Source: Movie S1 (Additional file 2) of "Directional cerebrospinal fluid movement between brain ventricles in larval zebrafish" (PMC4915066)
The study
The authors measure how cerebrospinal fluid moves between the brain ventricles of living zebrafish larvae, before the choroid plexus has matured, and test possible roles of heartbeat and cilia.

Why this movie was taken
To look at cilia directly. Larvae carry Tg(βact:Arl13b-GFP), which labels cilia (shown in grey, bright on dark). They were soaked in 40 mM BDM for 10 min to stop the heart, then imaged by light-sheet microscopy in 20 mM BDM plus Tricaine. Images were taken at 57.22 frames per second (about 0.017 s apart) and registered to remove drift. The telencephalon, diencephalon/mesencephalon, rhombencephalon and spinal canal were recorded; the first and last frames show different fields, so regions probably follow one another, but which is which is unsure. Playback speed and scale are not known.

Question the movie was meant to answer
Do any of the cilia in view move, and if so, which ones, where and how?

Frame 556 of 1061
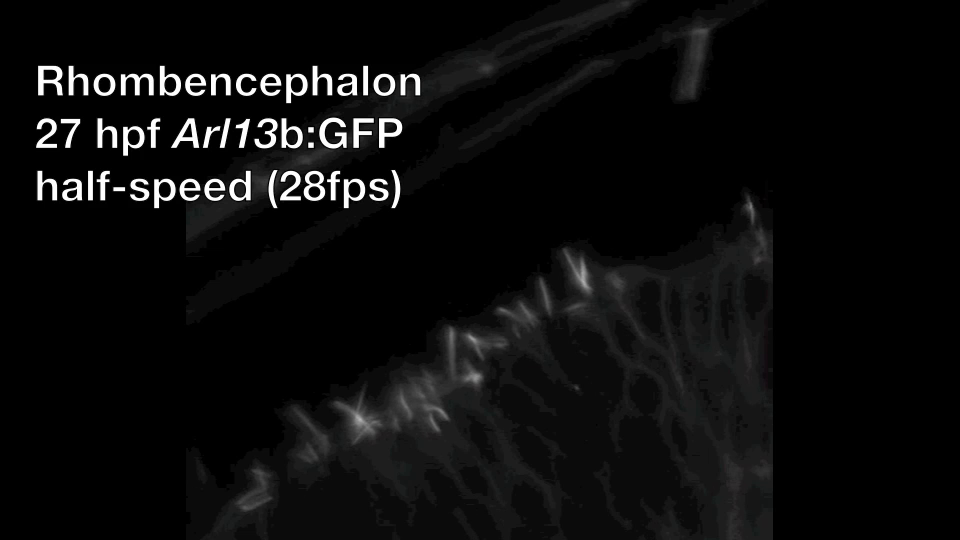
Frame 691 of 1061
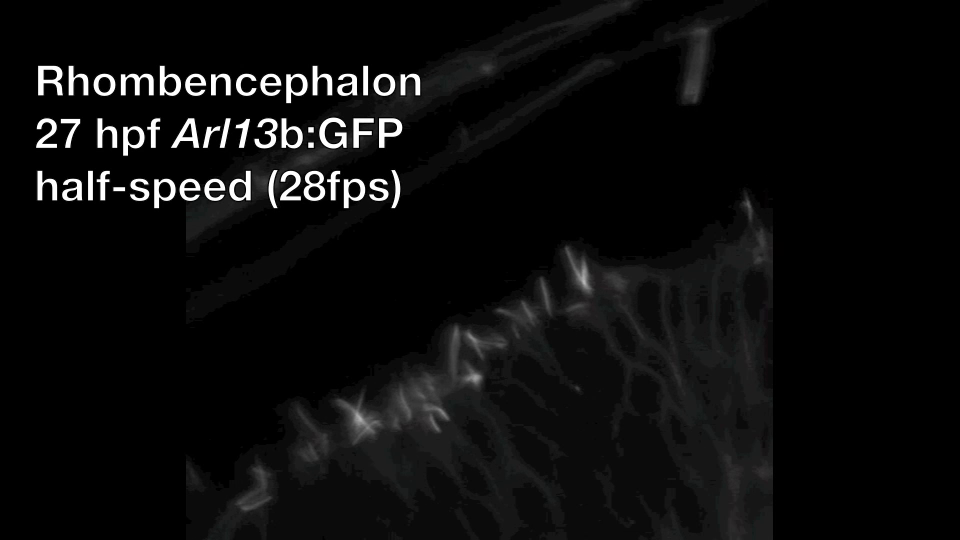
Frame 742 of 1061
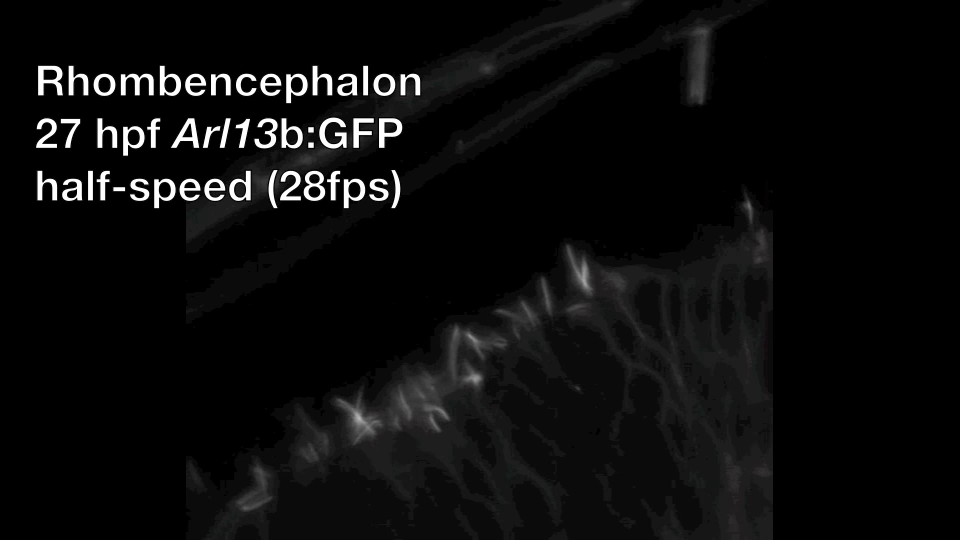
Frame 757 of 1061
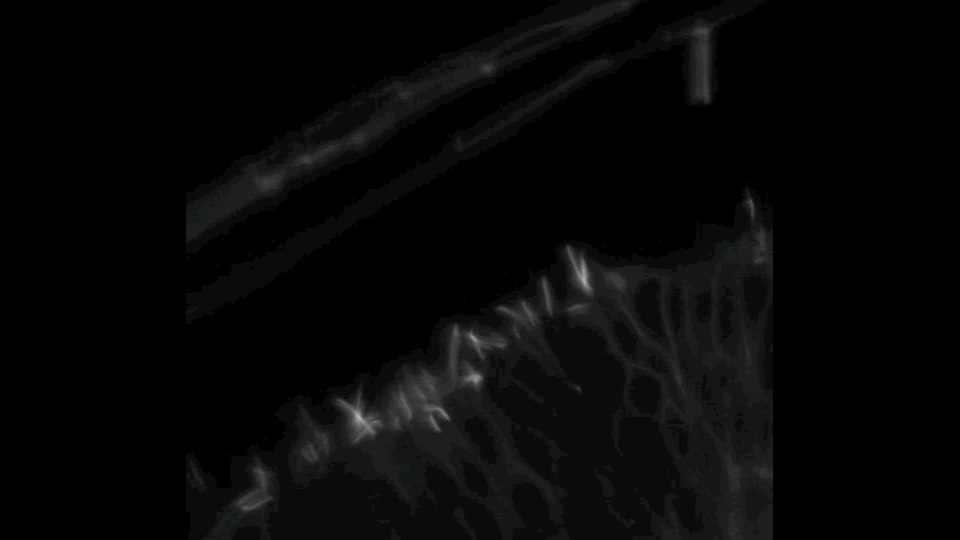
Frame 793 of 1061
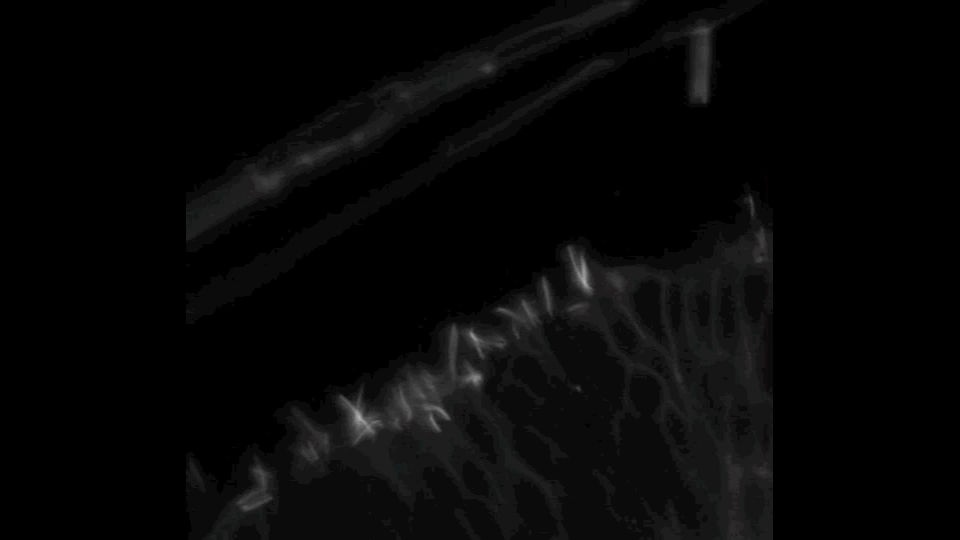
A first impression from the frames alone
Broad, parallel-sided ciliary projection on an otherwise nearly bare hindbrain roof. Seen: a wide band with nearly parallel sides and brighter edges hangs from the inner sheet, while the uncovered part of that sheet shows no other obvious cilium. Its width is unlike the thin rods of the facing neuroepithelium. Inference: it may be a tuft from a multiciliated cell or several adjacent cilia, which would be early. Alternatively it is a fast-beating cilium blurred within each exposure, although pivoting at one base should give a fan rather than parallel sides.

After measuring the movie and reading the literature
A lone broad projection on the hindbrain roof
In one movie of a one-day-old zebrafish, the thin roof over the hindbrain fluid space carries a single broad, parallel-sided projection bright for a cilia marker; it leans slowly and may be two or more cilia side by side, but the movie cannot prove that.

What decides this case cannot be tested here: there is no basal-body label, no axoneme stain, no z-stack and no faster recording. The beating test I could run is only partly informative, as explained below.

The hindbrain ventricle at 27 hpf has a thick neuroepithelium fringed with slender cilia, faced by a thin sheet that I take to be its roof. From that sheet hangs one straight, broad shaft, present in every frame viewed from 545 to 793. It is one projection in one animal and one optical plane. The rest of the visible sheet, about 80 um, shows nothing comparable, nor do the other three 27 hpf regions or the more caudal 51 hpf field.

Its width is about 19-20 px from base to tip at first, and later narrows slightly towards the tip. Four cilia on the opposite wall are 6-11 px wide. With a scale matched by eye to Fig. 5e, the shaft is near 9 by 2.5 um. The base plaque is as wide as the shaft. Brightness across it is two to three times that of the four cilia, a rough ratio because the display is clipped. Two ridges are separable at the tip in 3 of 6 time windows, but not lower down.

The shaft leans by 11-15 degrees about a nearly fixed base. The cause is untested. Rapid jitter is only 0.3-0.5 px, like the still neuroepithelium (0.35) and well below beating cilia in the 51 hpf diencephalon (1.62). Two results weaken this. Simulated sweeps at 28-29 Hz and around 52-63 Hz would also look still at this sampling, and the measure failed to flag the spinal canal, where the paper reports beating. Flicker is also 1.7 times that of the still hindbrain cilia.

I still favour two or more cilia side by side (about 50%), split evenly between one cell and neighbours. A blurred beating cilium (22%) and a membrane protrusion (22%) remain open. The first reader's shape is confirmed; the multiciliated cell is allowed, not shown.

The paper's cilia text and Fig. 5 do not describe the shaft; the Fig. 5e strip leaves the roof out. The nearest opened work is the Xenopus hindbrain roof, where cells with a few cilia appear among monociliated ones. Zebrafish veil cells at the roof border have one cilium each, and brain multiciliated cells are placed weeks later. If confirmed, the new part would be several cilia on a zebrafish roof cell at one day. At present it is a single lead for a basal-body stain.

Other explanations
(1) One beating or rotating cilium blurred within each exposure, about 22%. Against: for most frequencies from 5 to 27 and 31 to 49 Hz a simulated 18-px sweep moves the centroid >1 px, while the shaft moves 0.3-0.5 px; no fan. For: the simulation is blind at 28-29 Hz and at about 52-63 Hz and much above, 28-29 Hz lies inside the paper's spinal range (Fig. 5b), and the same jitter measure failed to flag the spinal canal; bright edges and raised flicker fit a sweep. (2) Membrane protrusion without an axoneme, about 22%. For: the transgene outlines cell membranes in these frames; a tube has bright edges. Against: far brighter than the sheet; bright base plaque. (3) One still defocused cilium, about 5%. Against: tip ridges and a flat end. (4) Streak or registration artefact, about 1%: it tilts about a fixed base and ends sharply.

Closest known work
Nearest: PMC3848805 (passages opened): Xenopus stage 35 hindbrain roof has elongated monocilia with several oligociliated cells, multiciliated by stage 40. Same: tissue and kind of structure. Differs: species, SEM with individual cilia resolved. PMC6395062 (passages opened): zebrafish hindbrain roof-border veil cells bear one cilium each. PMC11466456 (passages opened): brain multiciliated cells not yet differentiated at 3-4 weeks, citing D'Gama 2021, which I could not find in the open set. PMC8476544 (passages opened): at 30 hpf motile cilia differentiation just started in the most ventral and dorsal regions; multiple cilia in adults in contrast to larvae. PMC11167523 (passages opened): single glutamylated cilia in the rhombencephalic choroid plexus at 4 dpf. PMC9495466 (passages opened): motile cilium at 2 dpf, dorsal di-/mesencephalon. Left as new, if true: several cilia on a zebrafish hindbrain roof cell at about 27 hpf.

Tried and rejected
First crop off-field. My earlier claim that the 8-35 Hz range was excluded is withdrawn: a finer simulation shows blind spots. Spinal canal was tried as a positive control for jitter and flicker medians and failed; only the 51 hpf diencephalon worked. Neuroepithelial tilt fits gave -2.6 to -6.7 degrees for three cilia, noisy from clipping; by eye they move little apart from one that bends. One cross-section (c470) had wrong coordinates and was discarded. The second moving spot was rejected as a roof cilium hanging into the lumen. Only every second file frame was available.

